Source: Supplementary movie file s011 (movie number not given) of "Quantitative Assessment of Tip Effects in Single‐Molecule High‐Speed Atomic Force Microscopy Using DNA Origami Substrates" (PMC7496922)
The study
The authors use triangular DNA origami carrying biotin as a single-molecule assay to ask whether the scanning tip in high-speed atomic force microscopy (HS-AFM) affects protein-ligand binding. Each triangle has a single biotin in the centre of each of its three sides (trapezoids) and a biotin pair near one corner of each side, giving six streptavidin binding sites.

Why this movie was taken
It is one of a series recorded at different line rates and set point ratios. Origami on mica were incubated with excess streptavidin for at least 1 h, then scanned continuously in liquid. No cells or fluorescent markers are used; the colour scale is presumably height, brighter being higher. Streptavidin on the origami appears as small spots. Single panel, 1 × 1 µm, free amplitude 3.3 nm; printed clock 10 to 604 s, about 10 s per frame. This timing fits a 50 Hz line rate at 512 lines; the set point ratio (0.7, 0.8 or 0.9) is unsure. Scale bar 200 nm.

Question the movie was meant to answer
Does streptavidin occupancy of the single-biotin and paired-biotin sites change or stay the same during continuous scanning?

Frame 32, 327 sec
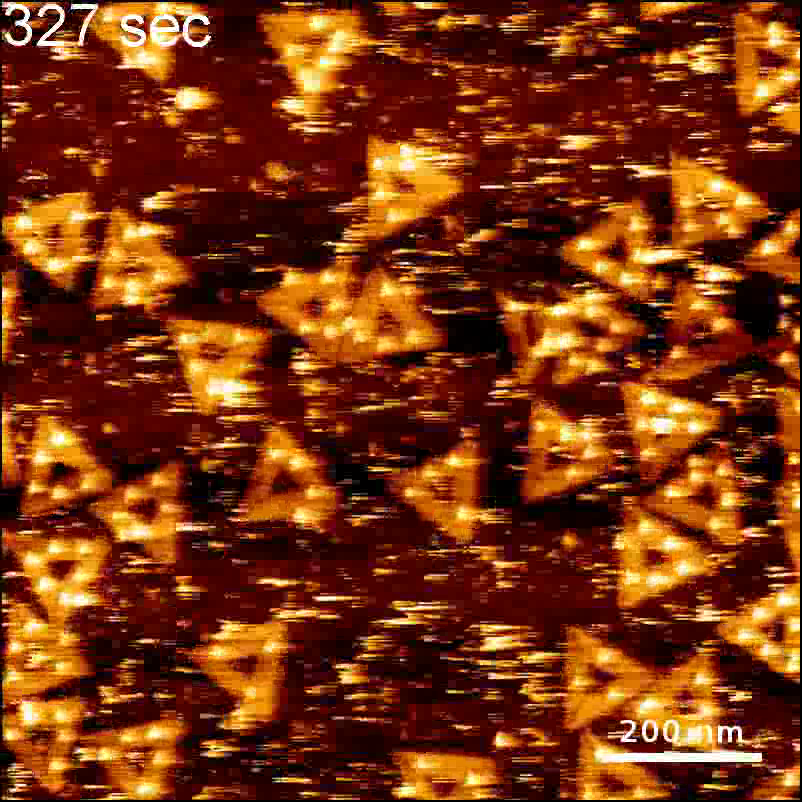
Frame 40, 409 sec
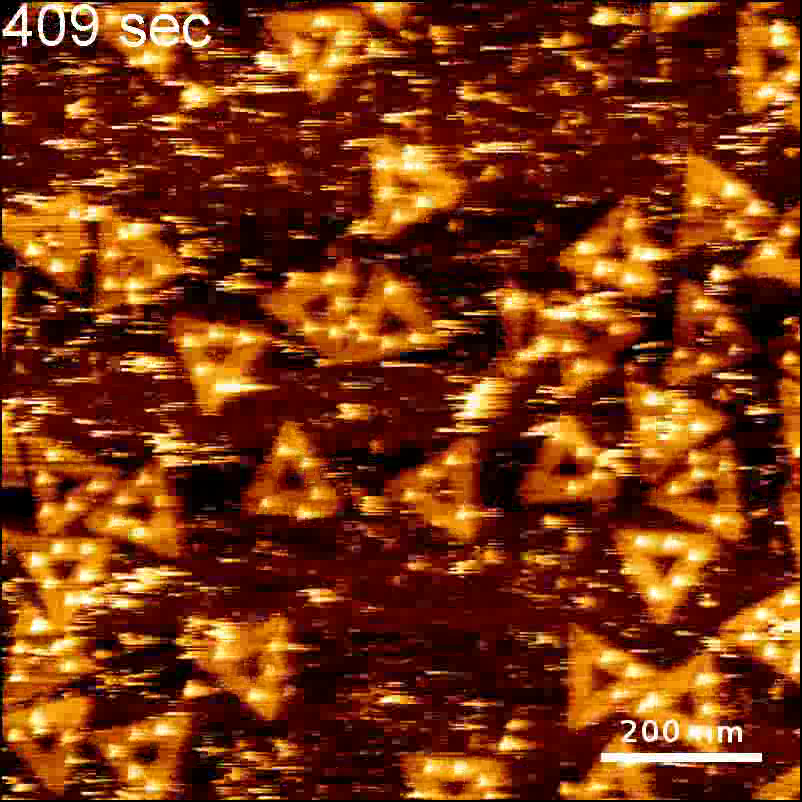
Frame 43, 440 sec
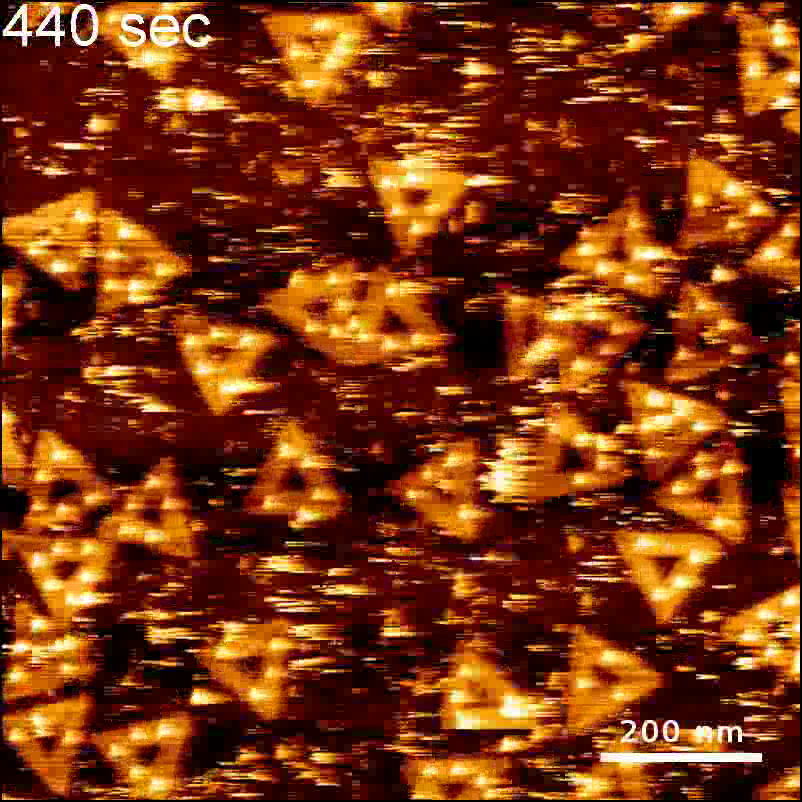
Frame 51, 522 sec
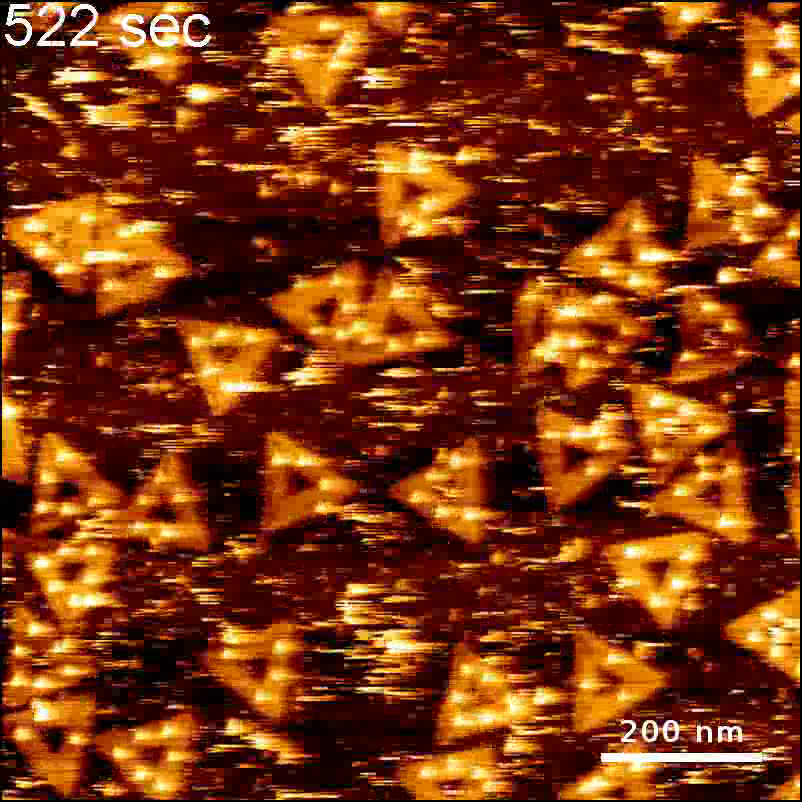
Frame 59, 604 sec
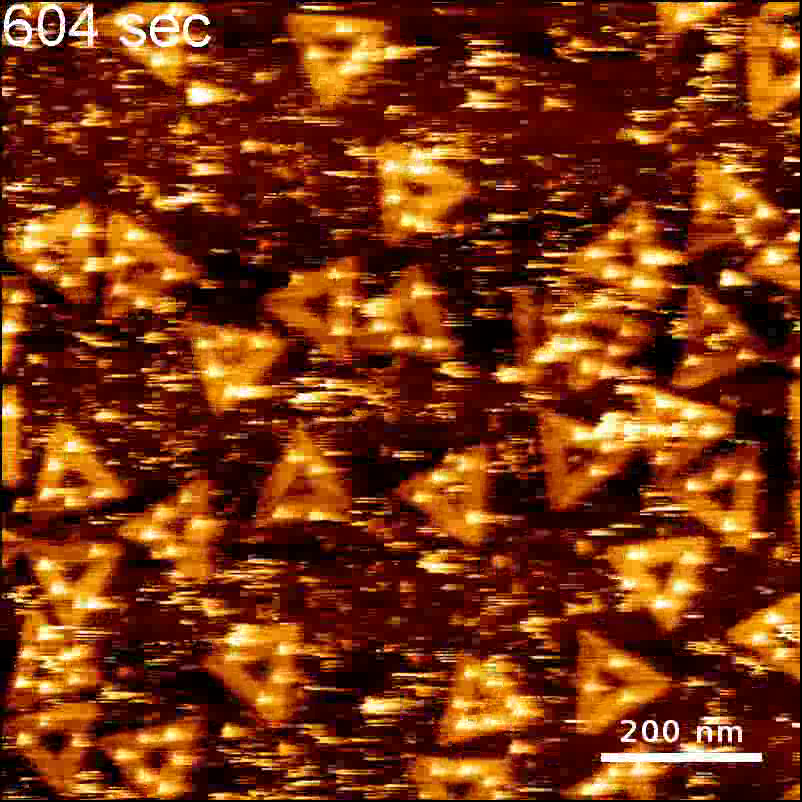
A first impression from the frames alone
An origami appears to pass its neighbour within about one frame without disturbing it. Seen: at 430 s two triangles touch; at 440 s the right one is gone and a triangle lies about 240 nm away on the other side of the partner, which keeps its pose. Inference: the partner lies roughly on the direct path, so a simple push along the mica would be expected to move it. Lift-off and re-adsorption, carriage on the tip, or arrival of a different origami fit better. The notes leave pushing open; the geometry argues against it. The base cut off along a scan line at 440 s suggests landing or motion during that scan.

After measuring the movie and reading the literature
DNA triangle hops past neighbour, perhaps flipped over
Under a fast-scanning AFM tip, a flat DNA triangle vanished from one side of its neighbour and a triangle appeared on the other side within about one 10 s frame, with its protein bumps in mirror-image order, so it either turned over or was replaced by another one lying the other way up.

What could not be tested comes first: no mark proves that the triangle that left is the one that arrived, raw trace and retrace heights are not available, and no clean sliding control was found.

DNA origami triangles on mica were imaged about every 10 s. Up to frame 42 two triangles touch at the lower right. In frame 43 the right one is gone and a triangle lies about 261 nm away, beyond its partner. It is the only matched loss and gain in 59 frames. The partner, roughly on the path, moves no more than about 2 px. The observation is confirmed.

The flat base in frame 43 is sharp, but the piece above it is rotated 18 degrees from the next frame. Turning during the scan explains the edge as well as landing does.

The streptavidin pattern is chiral by design. Old and new triangles match mirrored (0.67-0.81) and poorly otherwise (0.37-0.50), and 9 of 9 other origami take opposite signs against the two, two of them weakly. Frame by frame, 10 of 10 sampled frames before have one sign and 16 of 16 after have the other. Nine of nine controls kept handedness, but over frames before the event; the partner kept it across the event. A weaker six-site fit gave the same signs with small margins.

Motion in the plane cannot mirror a pattern. So either the molecule left the surface and turned over, or an origami of the opposite face replaced it. The pattern cannot choose: unrelated origami match as well, up to 0.81, and both classes are present. Timing, distance and the washing step favour one molecule. So does s012, where an origami moved about 87 nm, less than its width, and reversed (7 of 8 later frames negative); there only 1 of 6 stationary controls was clear. A likely displacement in s018 was not tested for handedness.

The text read does not mention hopping or turning. Figure 4 at SR 0.9, 50 Hz shows before and after without comment; Figures 2, 3, 5 and most supplement plots were not viewed. The nearest opened paper reports mirror-image adsorption orientations. Five searches of open papers found no in-situ flip.

In-plane sliding is disfavoured; turning over of one molecule is about even odds. A tip role is untested. A marker distinguishing the three sides, with raw trace and retrace heights, would settle it.

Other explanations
1. A different origami of the opposite face landed as the old one left (about 0.32). For: both classes lie on this surface, about 3 like the old triangle (a, g, l) and 6 like the new one (c, e, f, h; b and P weakly), and pattern matches between strangers are equally good. Against: it needs loss and gain within one frame and 260 nm on a washed sample, and fits the s012 case poorly.
2. Handedness misread because of text overlay, neighbours, tip shape or changing occupancy (about 0.12); the jump could then be a plain hop or carriage on the tip. For: the six-site schematic fit has small margins (new triangle in frames 44-45 only 0.67 against 0.65), hit its scale bound, and for the seven clearly classed origami agrees with the other method in 5, ties in 1 (a) and disagrees in 1 (c). In an earlier alignment the margin was only 0.67 against 0.55. Against: 26 of 26 frames.
3. Sliding or pushing along the mica (about 0.04). Against: the partner is roughly on the path and moves no more than 2 px; motion in the plane cannot mirror a pattern. For: raw lines were not available to exclude it.
4. Relay, the partner moving left and the old triangle taking its place (about 0.02). Against: partner position and pattern kept.
5. Spliced frames: not seen; frame differences and drift are ordinary.

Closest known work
Nearest: PMC12643347 (opened by keyword). Mirror-image adsorption orientations of a chiral origami on mica, and desorption of one orientation during washing. Same: handedness shows which face is up. Left as new: an opposite-handed origami appearing in place of a displaced one during continuous HS-AFM, in two movies.
PMC9853508 (opened by keyword): review of origami lattices on mica and bilayers under HS-AFM; diffusion, desorption and replacement with added Na+. Same: mobility and exchange. Differs: no turning over in the passages seen. This supports the replacement rival.
PMC8399889 (opened by keyword): weakly bound origami are mobile and susceptible to post-adsorption manipulation. Differs: no flip in the passages seen.
PMC7496922 (source, opened): same movie; effect on streptavidin only.
PMC12058615 (search listing only): lattice assembly on mica by HS-AFM.

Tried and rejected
Scan direction from band-wise drift: drift too small to decide. First band script failed on a library argument. First outline fit put the partner about 8 px off and locked on neighbours at the old site after frame 43; replaced by windowed correlation. Early pattern match: mirrored 0.67 against 0.55 unmirrored, and old triangle against partner undecided (0.57 and 0.56), so the alignment was redone. Six-site schematic fit: same signs for old and new triangle, weak margins, one control contradicting. The s012 displacement was meant as a sliding control with handedness kept; it reversed, so there is no clean sliding control, and its stationary controls c1-c4 and c6 are uninformative or ambiguous. Frames 14, 17 and 44 of s012 do not support the reversal. Body height does not tell the face. My earlier wording called the s018 hits small or unmatched; one pair is in fact likely matched and untested.

